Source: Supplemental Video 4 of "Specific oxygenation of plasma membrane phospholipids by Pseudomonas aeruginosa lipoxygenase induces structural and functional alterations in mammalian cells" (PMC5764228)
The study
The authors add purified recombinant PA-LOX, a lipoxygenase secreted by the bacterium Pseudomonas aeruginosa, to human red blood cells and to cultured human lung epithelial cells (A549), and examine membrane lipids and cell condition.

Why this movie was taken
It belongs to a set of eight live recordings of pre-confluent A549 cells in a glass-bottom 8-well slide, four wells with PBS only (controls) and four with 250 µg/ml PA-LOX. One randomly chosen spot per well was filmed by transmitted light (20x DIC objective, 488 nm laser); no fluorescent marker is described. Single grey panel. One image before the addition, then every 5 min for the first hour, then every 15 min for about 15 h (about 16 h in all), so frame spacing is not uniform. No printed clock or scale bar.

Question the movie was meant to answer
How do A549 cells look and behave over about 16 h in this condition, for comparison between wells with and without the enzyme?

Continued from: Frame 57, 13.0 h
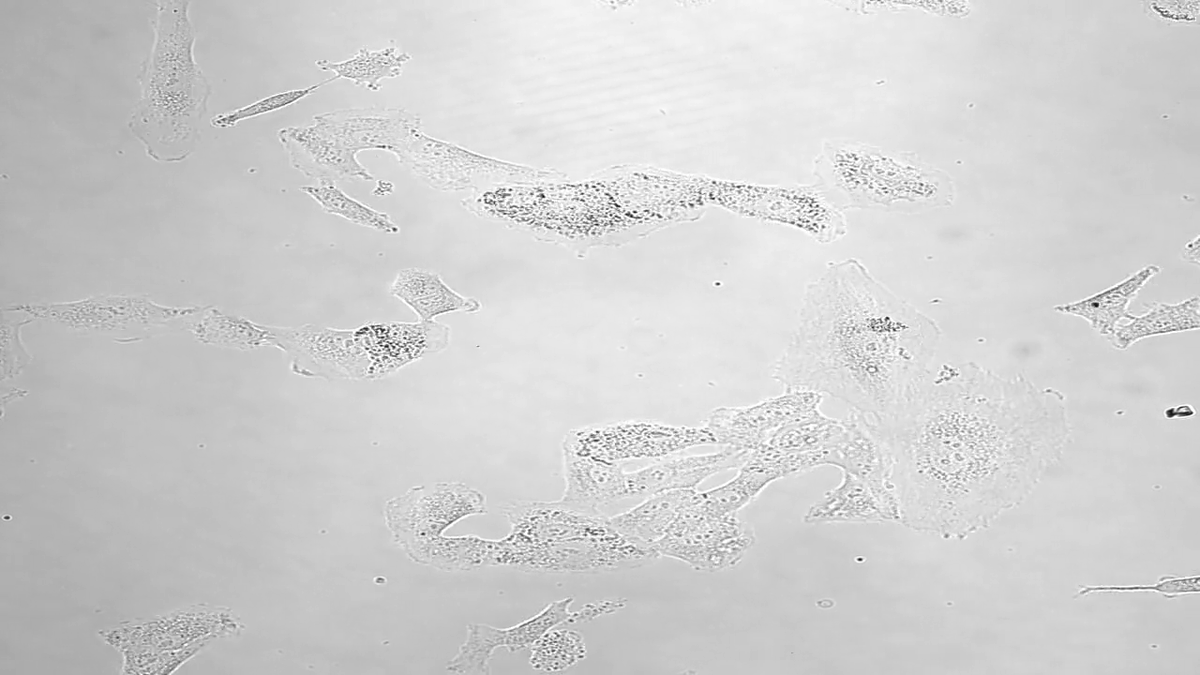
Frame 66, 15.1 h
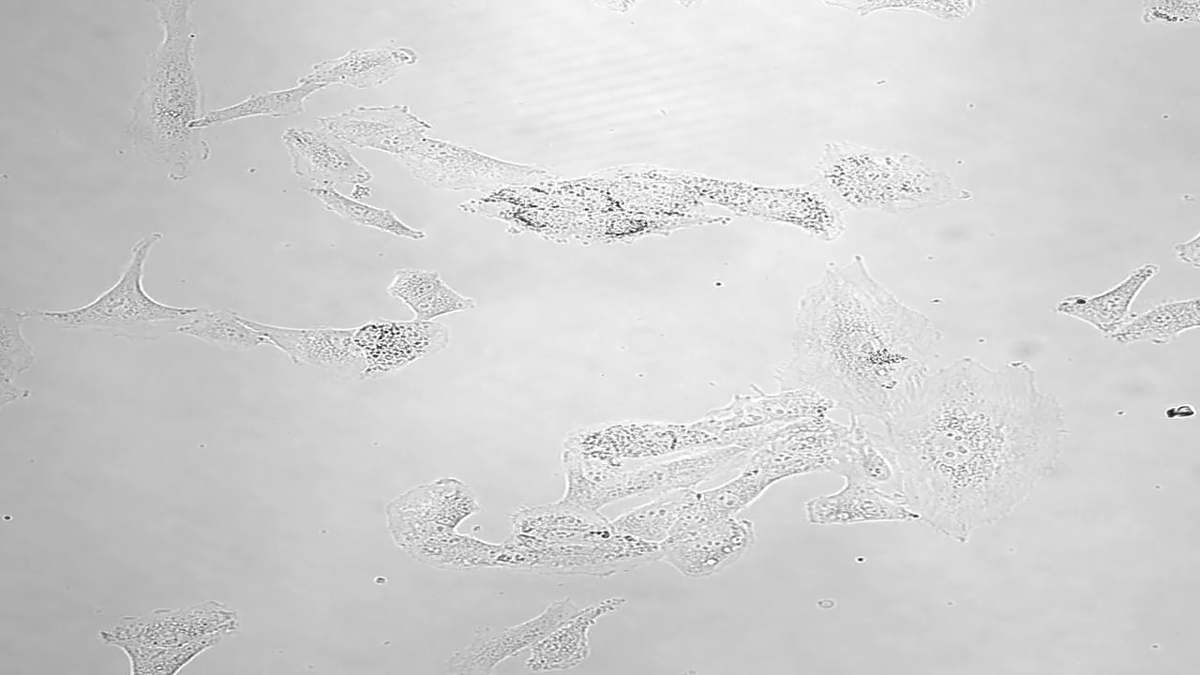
The A549 cells remain attached and motile at 15 h, the two most recent divisions are confirmed, and a tenth is very likely. The round granular daughter below the lower island elongates by 14.8 h and lies spread beside its sister by 15.1 h; this fits delayed re-adhesion and argues against injury blebbing. The upper left sisters spread and meet again broadly, while one reaches the long cell beside them.

In the upper island, the most granular cell draws in its lower margin from 13.4 h, is dense at 13.7 h and notched at 13.9 h. By 14.1 h it has become two granular bodies with a clear zone and fine radial fibres between them. They then spread in opposite directions, each with its own pointed process by 14.6 h. Cytokinesis explains this better than simple contraction, although overlapping neighbours hide part of the furrow.

The middle island's end cell pushes out a tall process from about 14 h; its concave sides suggest contractile tension between adhesions. The drifting granular clump is caught at the margin where the lower island meets the upper broad cell by about 14.4 h and stays there. The small motile cell has left the field by 13.7 h, and no cell visibly lyses.

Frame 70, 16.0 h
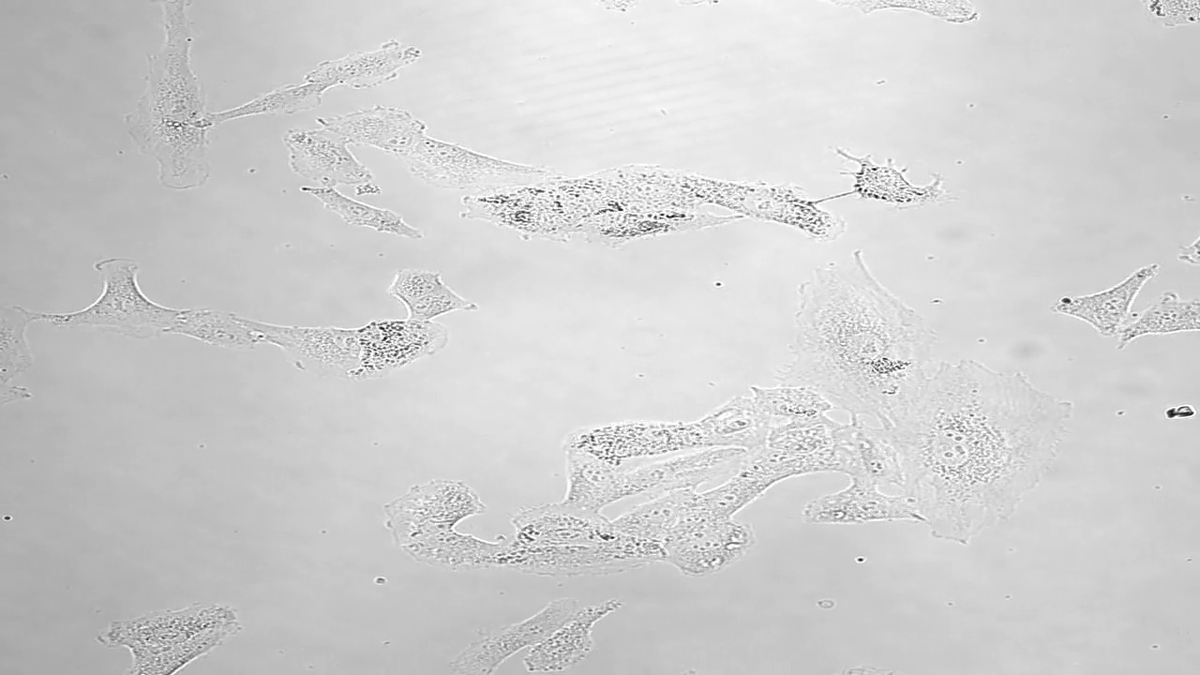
The A549 cells are still remodelling adhesions as the recording ends. The granular cell beyond the upper island remains spread through 15.8 h, then by 16.0 h draws into a compact body with curved, spiky arms. A taut strand to the island's end cell is probably a retraction fibre or stretched contact. Several cells here went from spread to condensed just as fast before dividing, so mitotic entry is the likeliest reading, but no furrow follows and abrupt detachment or injury cannot be excluded.

The middle island's end cell loses its tall process: it has thinned to a beaded thread by 15.5 h, and by 15.8 h a shorter, blunt, ruffling front has replaced it and then advances, probably renewed actin protrusion after adhesion failed. Small openings widen where the lower island meets the upper broad cell, suggesting tension across those contacts.

In the upper island, the two granular bodies from the very likely tenth division remain apart, each well spread. Sixteen hours of repeated division and respreading without general lysis fit a PBS well, though this movie alone cannot prove the treatment.

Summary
A549 cells spread by pushing out actin-rich lamellae, grip the glass through adhesions and pull with actomyosin. To divide, they contract, pinch in two and respread. Most stayed attached for about 16 h while changing shape, contacts and position. A round cell became two attached cells by about 0.9 h, and a lower-island cell divided at 1.6 h. Further divisions followed near 5.1, 7.0, 9.0, 10.0, 10.9, 11.8 and 12.5 h. A tenth, near 14 h in the upper island, is very likely: the cell notched, then two granular bodies spread apart, though neighbours hid part of the furrow. A cell cut by the field edge may also have divided between 6.3 and 7.0 h. Daughters usually respread within about an hour, though one stayed rounded until after 14 h. Times assume even frame spacing; if the first images were 5 min apart, as described, early events were faster and later clock times fall up to nearly 2 h earlier.

Ruffles moved around cell margins, and islands opened and closed gaps, so polarity and contacts were continually rebuilt. One damaged, blebbed cell was present at the start; it lodged on a broad cell and travelled around that cell's nucleus, with its bleb outline still visible hours later. At 16.0 h the granular cell beyond the upper island contracted abruptly, probably entering mitosis, with its fate unresolved.

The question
The movie partly answers the question. In this well, A549 cells remained largely spread, motile and able to divide for about 16 h, without general rounding, detachment or lysis. The 0.0 and 16.0 h frames show the persistence of most islands; 3.5 and 13.0 h show respread daughters and continued division. The damaged cell at 0.0 h predates any effect of the addition, and the contracted cell at 16.0 h is a single ambiguous case.

This behaviour fits PBS, but does not identify the treatment. Sister recordings that by file order would be enzyme wells also show spread, dividing cells, so continued division alone cannot separate the two conditions. Transmitted light does not report membrane lipids, membrane permeability or early death.

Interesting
1. A dead cell circles the nucleus of the upper broad cell. Its granular cluster lies above the nucleus at 3.5 h, below it at 7.0 h, above it again at 11.1 h and past its other side by 16.0 h. Its bleb outline is nearly the same width at 9.3 h as at 0.9 h, so it was not visibly digested. The bright ring beside the nucleus turned the same way through about 8 h, suggesting rotation of the nuclear region. Confidence is high for the movement, low for whether the corpse is engulfed or carried on the surface. Confocal imaging with a membrane dye and a pH-sensitive label on dying cells would test it.

2. Some cells may remodel adhesions hours before mitosis. The isolated cell loses its ruffles and is star-shaped by 7.0 h, then divides near 10.9 h; the crescent cell retracts from about 7.9 h and divides near 10.0 h. Confidence is low, because only two cells show it and many others stay flat until they round. Paxillin and FUCCI reporters would relate adhesion loss to cell-cycle stage.

3. The two broad cells never visibly divide, whereas several smaller cells do. They could be polyploid, senescent or simply slow-cycling. Confidence is high that no division was seen, low about the cause. DNA content, EdU incorporation and senescence-associated β-galactosidase, with longer tracking, would separate these.

